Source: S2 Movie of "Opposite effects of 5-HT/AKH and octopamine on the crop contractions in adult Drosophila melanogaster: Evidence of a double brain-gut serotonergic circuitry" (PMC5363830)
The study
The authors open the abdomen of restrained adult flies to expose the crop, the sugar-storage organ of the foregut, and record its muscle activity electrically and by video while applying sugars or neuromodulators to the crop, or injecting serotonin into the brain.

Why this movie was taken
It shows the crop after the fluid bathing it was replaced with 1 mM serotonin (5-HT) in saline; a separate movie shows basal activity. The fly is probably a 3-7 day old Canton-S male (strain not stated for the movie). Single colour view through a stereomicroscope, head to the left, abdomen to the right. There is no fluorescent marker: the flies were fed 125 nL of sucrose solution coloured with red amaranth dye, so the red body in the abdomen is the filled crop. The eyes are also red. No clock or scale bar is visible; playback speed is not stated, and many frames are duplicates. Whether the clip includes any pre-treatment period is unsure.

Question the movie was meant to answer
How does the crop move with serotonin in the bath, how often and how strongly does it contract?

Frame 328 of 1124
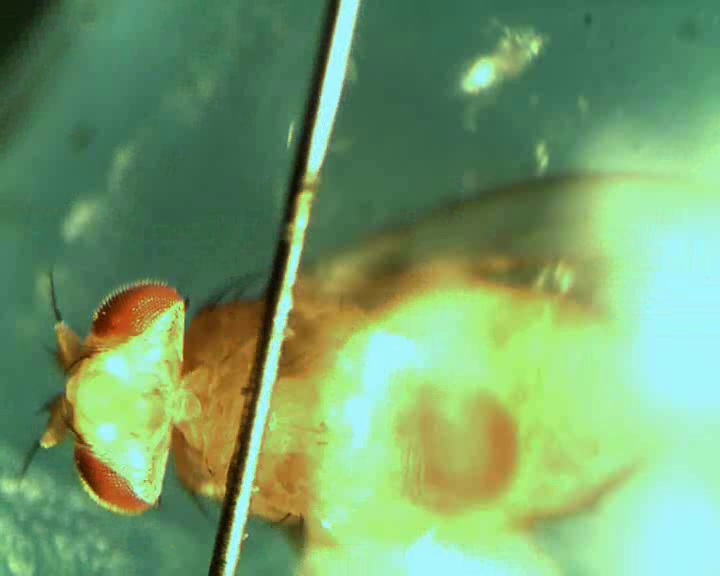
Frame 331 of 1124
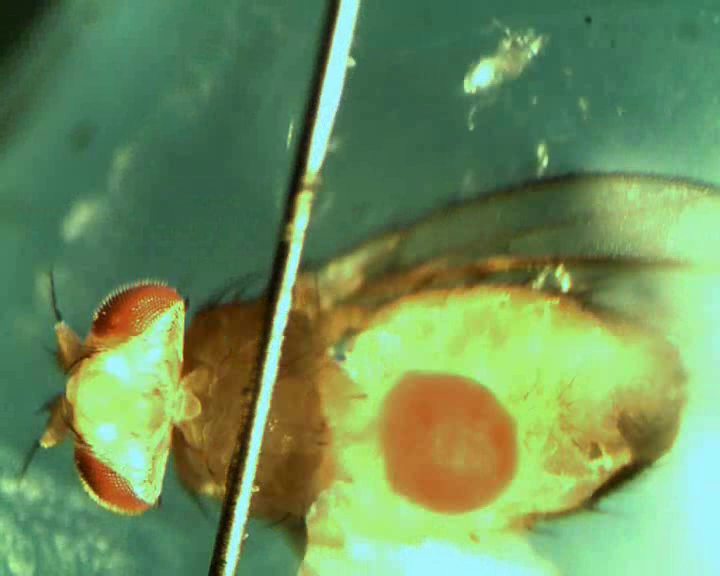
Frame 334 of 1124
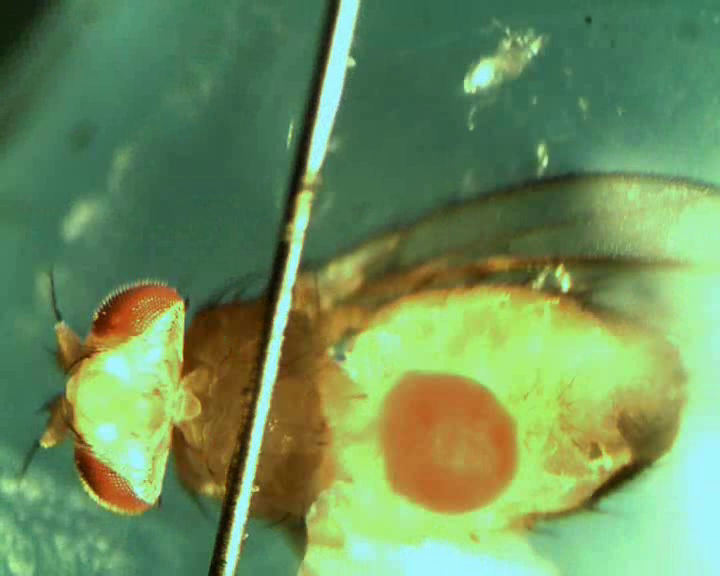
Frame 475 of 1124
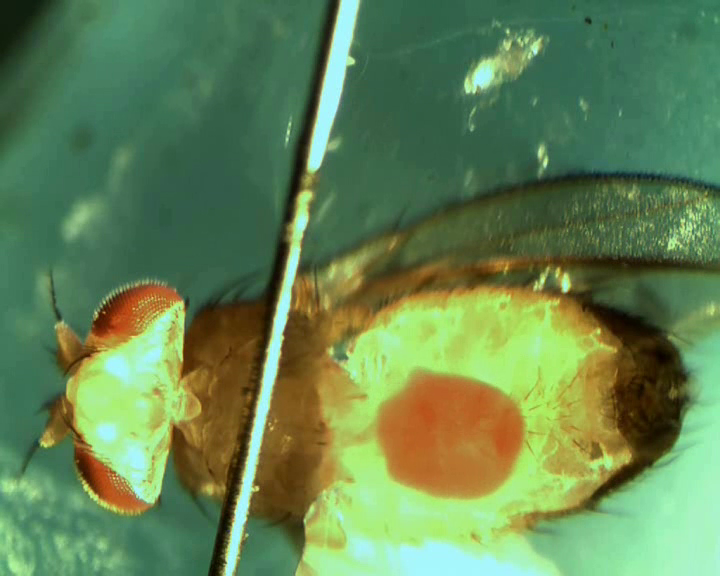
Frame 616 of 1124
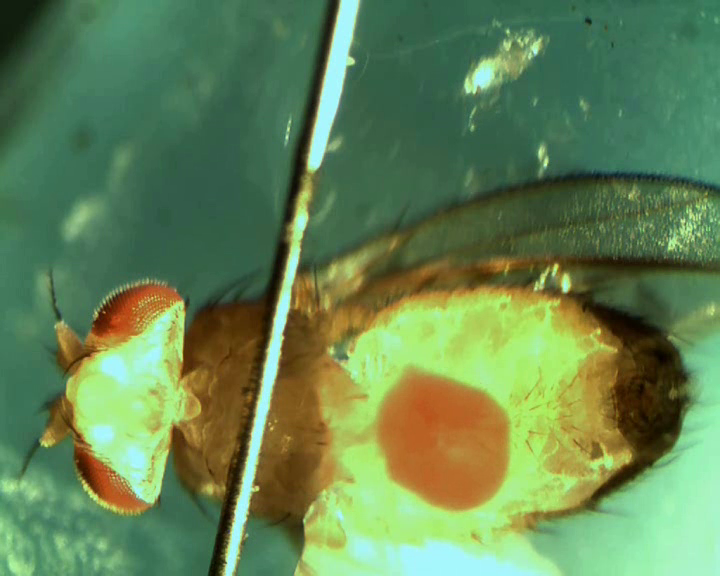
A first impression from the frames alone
The crop responds in two steps with opposite geometry: held narrowing first, then shortening with deep local contractions. Seen: soon after the exchange the crop becomes about 15% narrower across the body and slightly longer, and holds that shape with only shallow ripples to about frame 520. It then shortens, widens, and begins deep notching. It never returns to the long, narrow form: late frames show a sac wider across the abdomen than it is long, with the rear wall set forward. Inference: early rise in tone of fibres running around the sac may be a separate process from later shortening of lengthwise fibres and rhythmic contraction. Possible reasons are two receptors, a nerve-mediated step followed by a direct muscle step, or slow penetration to different fibre groups. The early step could instead be a stretch, cooling or osmotic reaction to the exchange, with only the second due to serotonin.

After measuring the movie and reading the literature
One serotonin-bathed fly crop held narrow before beating
In the one filmed fly whose bath was swapped for serotonin in view, the food-storage sac squeezed narrow and long for about 180 frames and then widened into large rhythmic beats; the squeeze resembles an ordinary beat held for longer, but no control shows that serotonin caused it.

What is missing comes first. Only one movie films a serotonin onset, in one fly, and no saline-only exchange, side view or muscle recording accompanies it. The cause and mechanism of what follows are untested.

The fly crop is a muscular sac that stores sugar. The bath is exchanged for serotonin at about frames 225-330. In a fresh outline of every kept frame, width then falls from about 138 to 120 pixels and length rises from 138 to 147 by frame 370. The sac stays so until about 530, with ripples of basal size, and then becomes wide and short (143-146 by 124-129) with wall movements about 2.5 times larger. Head and rear abdomen stay still and frames are not frozen. Lobes bulge one after another during release, so it is not rigid in-plane turning. The first reader's observation is confirmed, 1 of 1 onset movies.

The idea of two processes with opposite geometry is less secure. Basal beats are already brief narrowings with slight lengthening. The plateau-to-late outline change has cosine 0.92 with that beat and 0.95 with the late beating mode. A ketanserin-silenced crop is wide and short too, so that form may be the released state. The simplest reading is one ordinary movement held for a time and then released into larger repeats.

Several measurements pull the other way. The onset alone matches less well (0.79, 0.81, and 0.60 with S3 beats). Width and length move together inside the plateau (+0.47) and trade only weakly just after it (-0.32). Projected area drops about 6% at onset. Late pulses show no consistent direction.

The exchange itself may be the trigger. A smaller narrowing (142 to 133) starts at frame 153, before the exchange blob is seen. The ketanserin exchange gave no narrowing, but under a blocker. The isolated-crop movie cuts away during supply.

If playback is 25 frames per second (assumed; 17 basal beats in 1124 frames would be about 23 per minute, near the published 18.8), the hold lasts about 7 seconds.

The paper counts contractions and amplitude classes; sac shape and a held phase are absent from the text read and Figs 1, 6 and 7. Figs 2-5 and 8 were not opened as images. Other papers opened report rates, or a sustained contraction of a different organ. A real but single-fly observation of modest interest.

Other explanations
1. Mechanical, stretch, cooling or osmotic reaction to the exchange, only the later beating being due to serotonin: about 30%. For: onset within tens of frames of the exchange; no saline-only control. Against: S3's exchange gave no narrowing, but ketanserin may have blocked it. The earlier, smaller shift at 153-240 is neutral: it shows that the crop narrows without serotonin known to be present.
2. Two separate processes (fibres, receptors, or nerve then muscle), the first reader's idea: about 15%. For: weaker shape match of the onset, in-phase W and L in the plateau, stepwise release, notches only later. Against: plateau and beats largely share one axis; the wide-short form also occurs in a silenced crop.
3. Tilt or rotation: about 5%. In-plane: at onset the major axis does turn, 43 to 89 degrees, but the aspect ratio also changes (1.09 to 1.23), and at release the ratio falls to near 1.1 on the plot of a check while lobes bulge one by one, so rigid turning fails. Orientation values for the release were requested in a check but did not print. Out-of-plane tilt is not excluded; a dark rear patch in the plateau may be a fold or thicker pouch.
4. Drift, focus, frozen frames, segmentation: not the cause of the changes at 339-370 and 530-570.

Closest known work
Nearest, opened: PMC5363830 (source), same movie: frequency and amplitude rise under 5-HT. Left over: the held narrow phase before the beats and its geometry, seen once.
PMC4405368 (Rhodnius allatotropin and serotonin, passages read): a 'maximum and sustained contraction' of the dorsal vessel at the highest allatotropin dose; different agent and organ; crop wave rate unchanged by serotonin.
PMC3969292 (honeybee 5-HT and crop contraction, opened but only the abstract opening returned): same amine and organ type; a tonic phase could not be checked.
PMC3841069 (Phormia crop channel blockers, passages read): contraction rates only.
PMC5681264 (D. suzukii myosuppressin, passages read): inhibition, counted after a 1 min wait, so a brief early phase would be missed.
Liscia et al. 2012 (5-HT and calcium in blowfly crop), cited by these papers, was not available to read and is the likeliest place for a tonic effect. That visceral muscle can respond first tonically and then phasically to excitatory agents is recalled general knowledge, not tested here.

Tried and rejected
A check segmentation eroded the pale side of the sac; a check printed no numbers; a check replaced both. S3 outlines after ketanserin miss a wedge, so only bounding-box L and W are used there. 'Top abdomen' registration gave false jumps. Requested orientations for frames 496-600 did not print. Lagged correlation of notching with width gave mixed signs. S4 after 5-HT: major axis 169-176, minor 109-115 px, no narrow plateau, but the sac was moved and supply was not filmed at working magnification. Paper term search failed.

